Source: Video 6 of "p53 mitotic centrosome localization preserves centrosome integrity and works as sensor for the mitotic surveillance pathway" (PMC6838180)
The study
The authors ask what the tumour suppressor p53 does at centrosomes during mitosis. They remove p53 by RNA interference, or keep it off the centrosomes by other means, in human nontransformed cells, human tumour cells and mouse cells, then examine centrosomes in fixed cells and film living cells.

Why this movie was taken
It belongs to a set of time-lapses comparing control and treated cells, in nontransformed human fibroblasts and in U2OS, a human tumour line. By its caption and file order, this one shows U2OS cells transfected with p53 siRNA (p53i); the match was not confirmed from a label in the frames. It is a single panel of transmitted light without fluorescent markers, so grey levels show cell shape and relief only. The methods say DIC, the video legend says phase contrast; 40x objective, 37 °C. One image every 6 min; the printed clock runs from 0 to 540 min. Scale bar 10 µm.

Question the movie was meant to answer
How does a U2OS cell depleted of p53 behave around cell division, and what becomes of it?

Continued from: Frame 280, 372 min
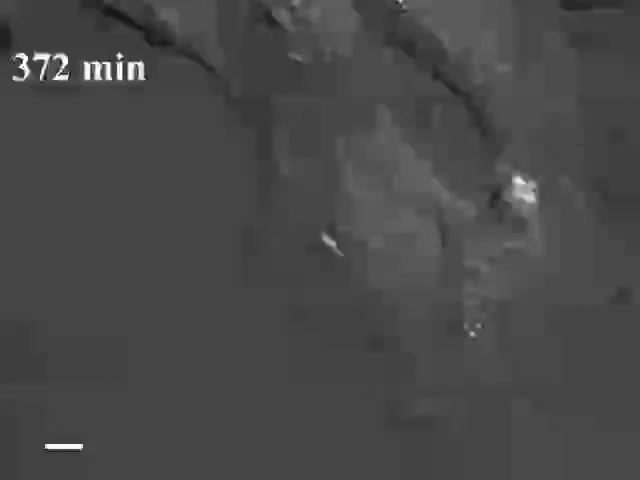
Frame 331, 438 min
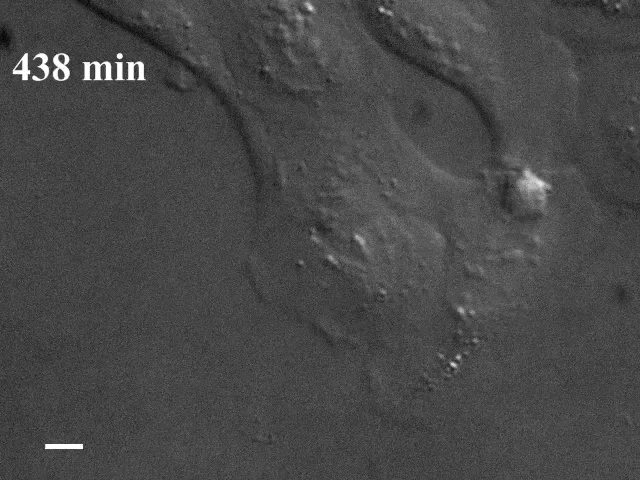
The undivided cell remains spread and active in what looks like interphase, more than six hours after furrowing. Its outer lamella keeps an irregular, ruffled margin in nearly the same place, so local protrusion appears balanced by retraction. No cleft, rounding or blebbing appears.

Clearer frames from 390 min show a smooth dome roughly 20 µm across, probably the nuclear region, with granules gathered along one flank, perhaps perinuclear vesicles. The short, steep boundary seen since about 342 min continues around this dome, which favours its being the dome's own edge over a cell-cell contact. Two nuclei cannot be distinguished, leaving binucleation inferred and p53's contribution untested.

From about 402 to 438 min, the edge facing the granular neighbour becomes more curved as its lower end advances about 5 µm into the gap, probably by thin-sheet spreading from either cell. Between 426 and 438 min, the neighbour's granule column rearranges into an oblique row about 23 µm long while its compact body barely moves, favouring local cytoplasmic transport over whole-cell movement.

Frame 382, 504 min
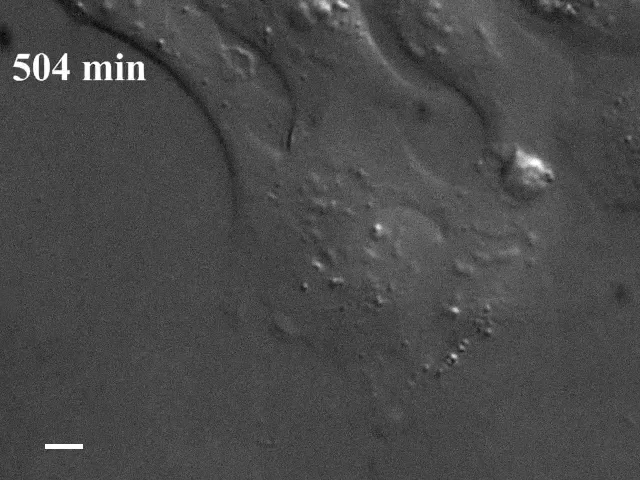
The undivided cell stays in interphase more than seven hours after furrowing but begins to spread further. Its lower margin, which had held its place since about 240 min, advances from roughly 440 min, gaining about 9 µm along its lower flank and 3-4 µm toward its corner by 504 min, with ruffles at 450-474 and 486 min. Protrusion, probably Rac-driven, now outweighs retraction there. The outer concave edge also shifts about 6 µm outward, probably by spreading.

Its presumed nuclear dome becomes distinct at 480-504 min, with a smooth arched edge, which supports reading the steep boundary as the dome's own. Only one dome is apparent: two overlapping nuclei, one large re-formed nucleus or simply thick cytoplasm could produce it, so binucleation remains inferred. No rounding, death or new cleft appears.

Near the upper taper, a small inner margin seen from about 450 min develops into a long, sharply ended arc by 504 min, probably a neighbour's contractile edge pulling free of an overlapping sheet. This argues against fusion there.

The granular neighbour's compact body moves about 6 µm while its granule row largely stays put, so the two are not rigidly coupled.

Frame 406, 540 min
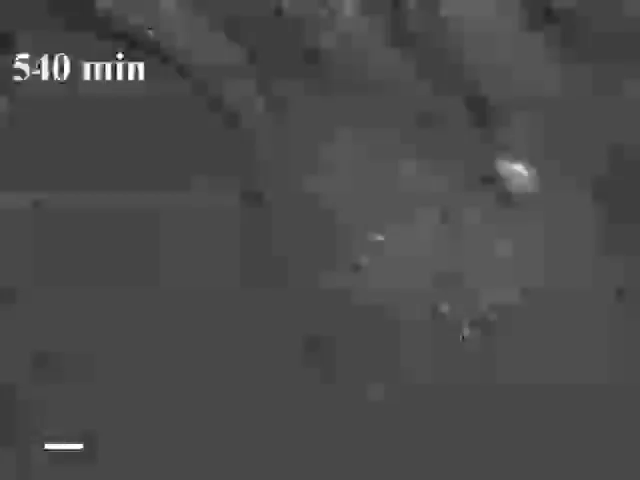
The undivided cell stays spread and alive to the end of filming, about eight hours after furrowing, with no new cleft, rounding or blebbing. Its lower lamella ruffles strongly at 510-522 min and softens by 534 min with little further gain, so its recent advance, probably Rac-driven, is stalling. At 510-522 min granules outline a second, fainter round area about 12 µm across beside the nuclear dome. It could be a second nucleus, but it lacks the dome's smooth raised edge and is indistinct by 528-534 min, so it cannot be counted.

Near the upper taper, the sharp tip of the inner arc withdraws and fades between 504 and 522 min, as expected if a neighbour's contractile edge is pulling off the overlap. By 534 min a clearer curved margin reaches toward the granular neighbour's compact body, which barely moves. Its granule row breaks into small clusters by 516-522 min, again suggesting local transport. Compression hides most detail at 540 min.

Overall, this cell rounded, cleaved once, probably regressed its furrow and survived as one body. That fits binucleation and tetraploidy, but the nuclei were never countable, and neither the p53 depletion nor its causal role can be established from this cell alone.

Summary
Dividing animal cells loosen their adhesions, stiffen the cortex and round up, then cleave with an actomyosin ring. The midbody bridge must hold until abscission makes separation permanent. Here a spread U2OS cell about 100 µm long rounds up between 11 and 18 min and stays rounded to 53 min. By 59 min a single furrow has narrowed it to two similar lobes joined by a 3-4 µm neck. The daughters then draw together instead of parting, their centres closing from about 24 to 16 µm: their waist widens at 90-96 min, and by 102 min one smooth body remains, most probably through furrow regression. That body puts out all-round protrusions by 120-126 min, probably through actin assembly and renewed adhesion, and flattens mainly between 160 and 320 min. It then stays spread to 540 min, with ruffling at a fixed lower margin until about 440 min and a further advance of up to about 10 µm there by 510 min. No second rounding, new cleft, blebbing or death is seen. Its nuclei were never countable, so binucleation is inferred.

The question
Partly answered. This cell, presumably p53-depleted, enters mitosis and cleaves about 35-48 min after rounding, without an obvious arrest. It then apparently fails cytokinesis and survives as one adherent cell for more than seven hours. The rounded pair at 59-66 min, the widening junction at 90-96 min, the single body at 102-108 min and the undivided spreading cell through 276 min and later show this. Frame 540 is too compressed to add much. The control-siRNA U2OS cell filmed for the same study cleaved 24-36 min after rounding; its daughters became angular within 6-12 min, moved from about 18 to 24 µm apart by about 20 min, and were still two cells at 216 min. The legend for this video says its cell fails to divide and becomes binucleated: the frames support the failure, but not a nuclear count. A single furrow suggests functionally bipolar division, but centrosomes and chromosomes are invisible. Without a treatment label in the frames or more cells, the failure cannot be attributed to p53 loss.

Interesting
First, the failure comes late: the furrow ingresses almost completely within roughly 6 min, then regresses about 40 min later. This points to a faulty midbody anchor or trapped chromatin more than to failed ring assembly; in other cells, failure of the checkpoint that guards trapped chromatin can end in binucleation (PMC5192180). I am moderately sure. Filming labelled histone, membrane, anillin and midbody proteins would test it.

Second, the daughters approach each other from 66 min and are still round 25-31 min after cleavage, when the control pair had already spread and moved apart. Integrin adhesion is normally needed for abscission, and its failure can yield tetraploid cells (PMC6702736), so poor traction might help a weak bridge reopen. Equally, weak spreading may be a result of the failing division, or chance. My confidence is low. Micropatterns that enforce or prevent separation, combined with traction-force imaging, could distinguish these.

Third, one pointed end persists through rounding, and the division axis lies within about 15° of it but about 30° off the cell's interphase long axis, so a retained adhesion may have oriented the spindle. In other cells the spindle axis follows where the edge retracts during rounding (PMC4910015). One cell makes this tentative, and chance alignment is possible. Imaging integrins, retraction fibres and spindle poles, then cutting the attachment by laser before anaphase, would test it.

